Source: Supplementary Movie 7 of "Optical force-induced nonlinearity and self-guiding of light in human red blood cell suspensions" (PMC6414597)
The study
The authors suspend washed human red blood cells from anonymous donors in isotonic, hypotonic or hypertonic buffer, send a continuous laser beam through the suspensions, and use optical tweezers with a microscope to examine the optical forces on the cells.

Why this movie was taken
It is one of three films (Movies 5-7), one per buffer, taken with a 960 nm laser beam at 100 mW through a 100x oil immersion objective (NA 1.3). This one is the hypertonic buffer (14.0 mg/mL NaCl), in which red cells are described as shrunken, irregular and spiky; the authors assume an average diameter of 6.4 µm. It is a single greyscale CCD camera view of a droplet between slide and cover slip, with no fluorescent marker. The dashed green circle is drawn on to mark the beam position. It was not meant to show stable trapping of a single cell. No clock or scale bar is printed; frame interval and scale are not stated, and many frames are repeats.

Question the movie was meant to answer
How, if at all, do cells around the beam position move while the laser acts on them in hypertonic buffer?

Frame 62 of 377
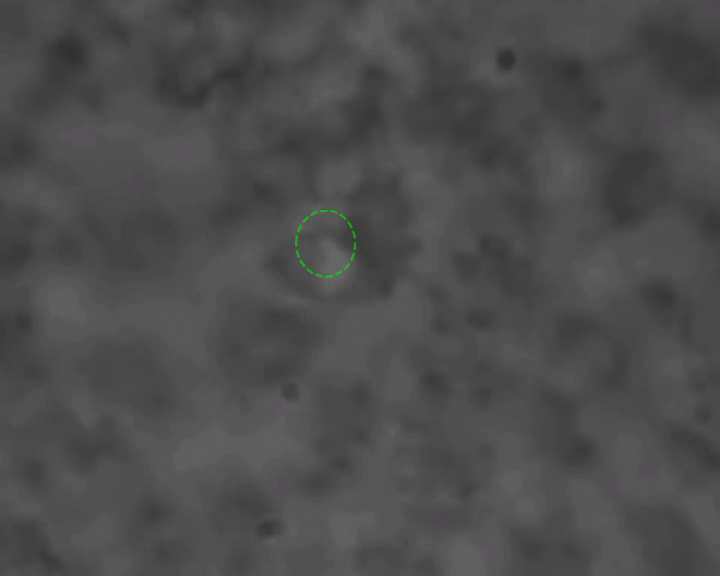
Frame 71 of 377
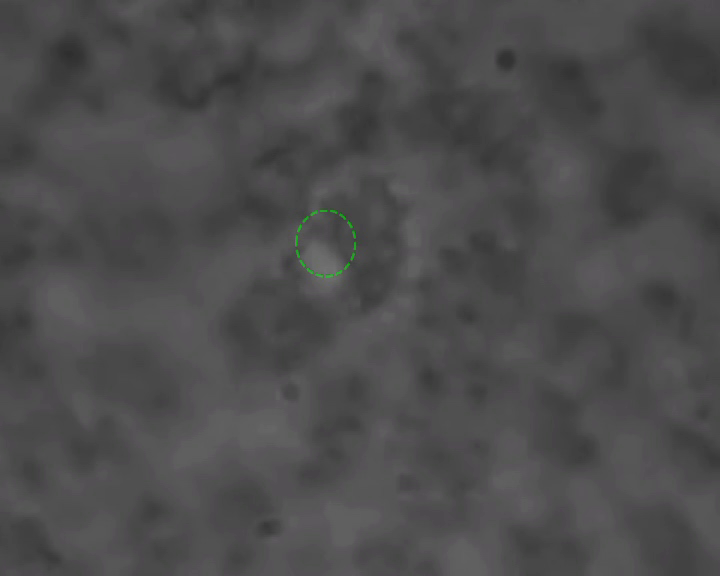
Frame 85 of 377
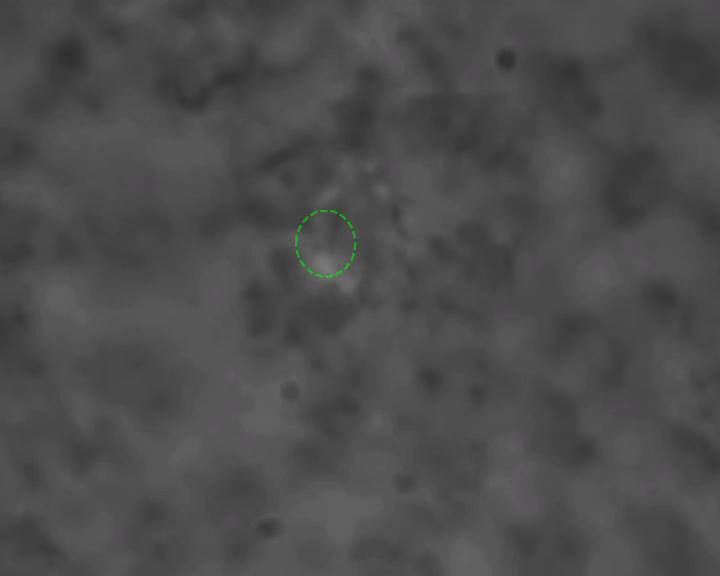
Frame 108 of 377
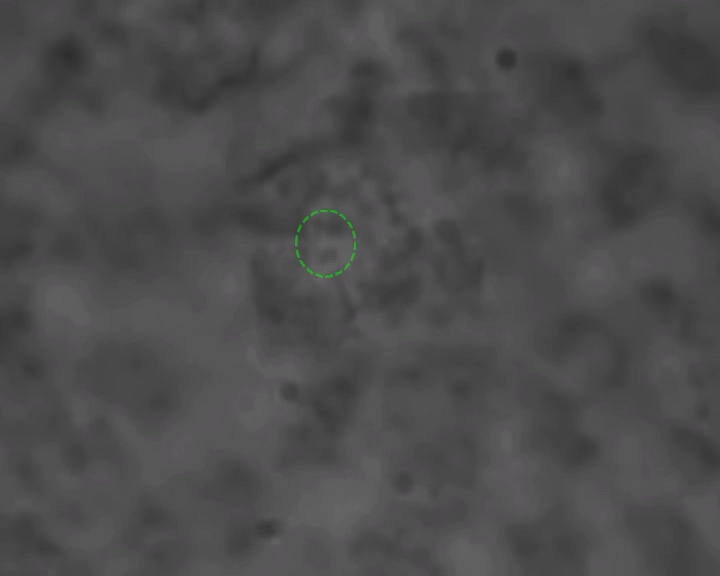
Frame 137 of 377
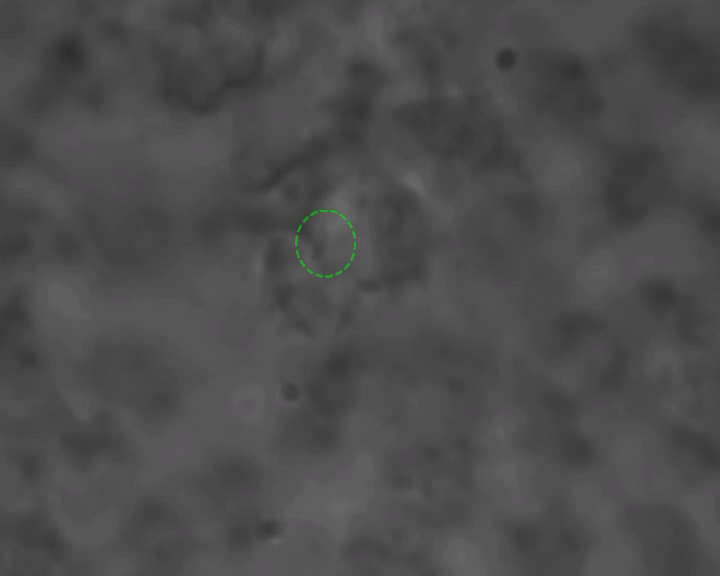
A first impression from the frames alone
More cell material enters the beam than stays in view: possible axial pumping or stacking of red cells. Seen: at frames 95-127 lobed and beaded material, apparently from several cells, surrounds the beam. By frames 179-211 only one roughly single-cell outline remains, and no equivalent material is seen leaving sideways. The outline then breaks up in place (258-263) as another cell arrives, and that cell also thins to a rod by 369. Established: scattering force pushes high-index cells along the beam axis. Inference: the beam may act as a slow conveyor, drawing cells in sideways and sending or stacking them along the axis. That would explain the turnover, the emptier zone on the right and the lack of a single held cell. An axial column of dense cells could also guide light. Tilting or overlap of the same few cells could give the same picture.

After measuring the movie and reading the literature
More red cells enter beam than remain visible
At the one beam site filmed in salty buffer, shrunken red cells appear to move sideways into an infrared laser spot faster than they build up in view, so some may overlap, turn edge-on or leave focus, but one focal plane cannot say which, and the source paper already proposes that light pulls such cells inward and pushes them forward.

The decisive test, counting cells above and below focus, cannot be run on these films. My substitute, an area budget, failed one of its own checks: it missed emptying that is plain to the eye in Movie 10. What follows concerns one film and one beam site.

The film shows crowded, spiky red cells around a 960 nm beam; only about 80 of 377 frames are distinct. Cells within about one cell width move inward by roughly 83 px in all, while distant cells barely move. About 2.8 cell areas of dark material enter a 110 px ring and 0.7 are retained, against no shortfall in eight off-beam rings. The shortfall is positive in 9 of 9 settings, at 1.5 to 2.9 cell areas, and 1.2 to 2.4 before frame 310.

Two losses are visible. Neighbouring cells become one outline at 137-158, where area does fall. The held outline fades in place at 258-264 as another cell arrives, but there the budget shows no net loss, perhaps because the newcomer replaces it. Far contrast is steady at both times, so refocusing is not the cause. About half the shortfall builds up earlier, at 60-130, as cells pile together, which favours overlap or stacking over steady export. Near frame 312 the whole field changes sharpness, so the late 'rod' is not evidence. A lasting emptier zone was not confirmed.

Cause and direction are untested. Modelling says a single beam turns a red cell edge-on and holds it weakly along the axis, so turning, stacking and export are all natural. I give one-way export about 25%.

Of five other films, one (Movie 8, 960 nm, low NA, hypertonic) repeats the shortfall. The isotonic and hypotonic films show small shortfalls, with lasting clusters or pairs, but there is one film per buffer and cell size and contrast differ. Movie 4 loses cells from focus by eye only.

The idea is largely the authors' own. They state that cells move inward and forward to form a light guide and report expulsion at 532 nm and low NA; a later paper says the same for sheep cells. For high NA they describe clustering, and Fig. 3c marks only inward arrows. Five literature searches found no count of such exchange, in a partial index. What remains new is a loosely measured shortfall in one film. A z-stack or side view would decide it.

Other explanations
1. Same few cells overlap and turn edge-on, none exported: about 50%. For: timing of the shortfall; modelling puts a single red cell edge-on (PMC9867239); narrow cells in Movie 5. Against: by eye the 258-264 outline fades rather than narrows.
2. Measurement bias (flow reads shape change or spikes as inward motion; darkness is not cell mass): about 25% as main cause. For: failed on Movie 10; off-beam shortfalls are themselves mostly negative, about -0.3. Against: sign held in 9 of 9 settings; off-beam rings are near zero.
3. Refocus or cut: likely at 312-313, but the shortfall to 310 is already 1.2-2.4.
4. Lysis or contrast loss: about 5%. The paper saw no damage at 532 nm, 450 mW; untested at 960 nm.
5. Convection or heating: about 5%; distant cells barely move, but axial flow is untested.

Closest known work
Nearest: PMC6414597 (source, opened): same mechanism and same idea of a guiding column; it reports expulsion at 532 nm and low NA, and clustering at high NA. Left as new: only an area shortfall in its own 960 nm, NA 1.3 hypertonic film.
PMC9391334 (opened, passages): sheep red cells attracted and pushed forward as a centimetre-long waveguide; no single-cell exchange.
PMC9867239 (opened, passages): model of one biconcave cell at 1064 nm, NA 1.3; turns edge-on, negligible axial stiffness without cell weight; no crowds or spiky cells.
PMC13671685 (opened, passages): model with echinocyte-like shapes; lateral hold, weak axial hold; single cells.
PMC13395187 (title and opening only): trapped red cells as lenses in vivo; different question.

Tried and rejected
Global drift: rejected. Refocus at 137-179 and 258-263: rejected by stable far contrast; not rejected at 312-313. Rod by 369: set aside, since it follows that step. Dark fraction alone as a cell count: rejected, since it mixes focus and mass. Budget as a trusted cell count: rejected, since it misses visible emptying in Movie 10. Steady conveyor read from timing: weakened, since about half the shortfall comes at 60-130. Checks gave no usable result (missing module; empty output) and were rewritten. Movies 2, 3 and 9 were not opened (limit of five).

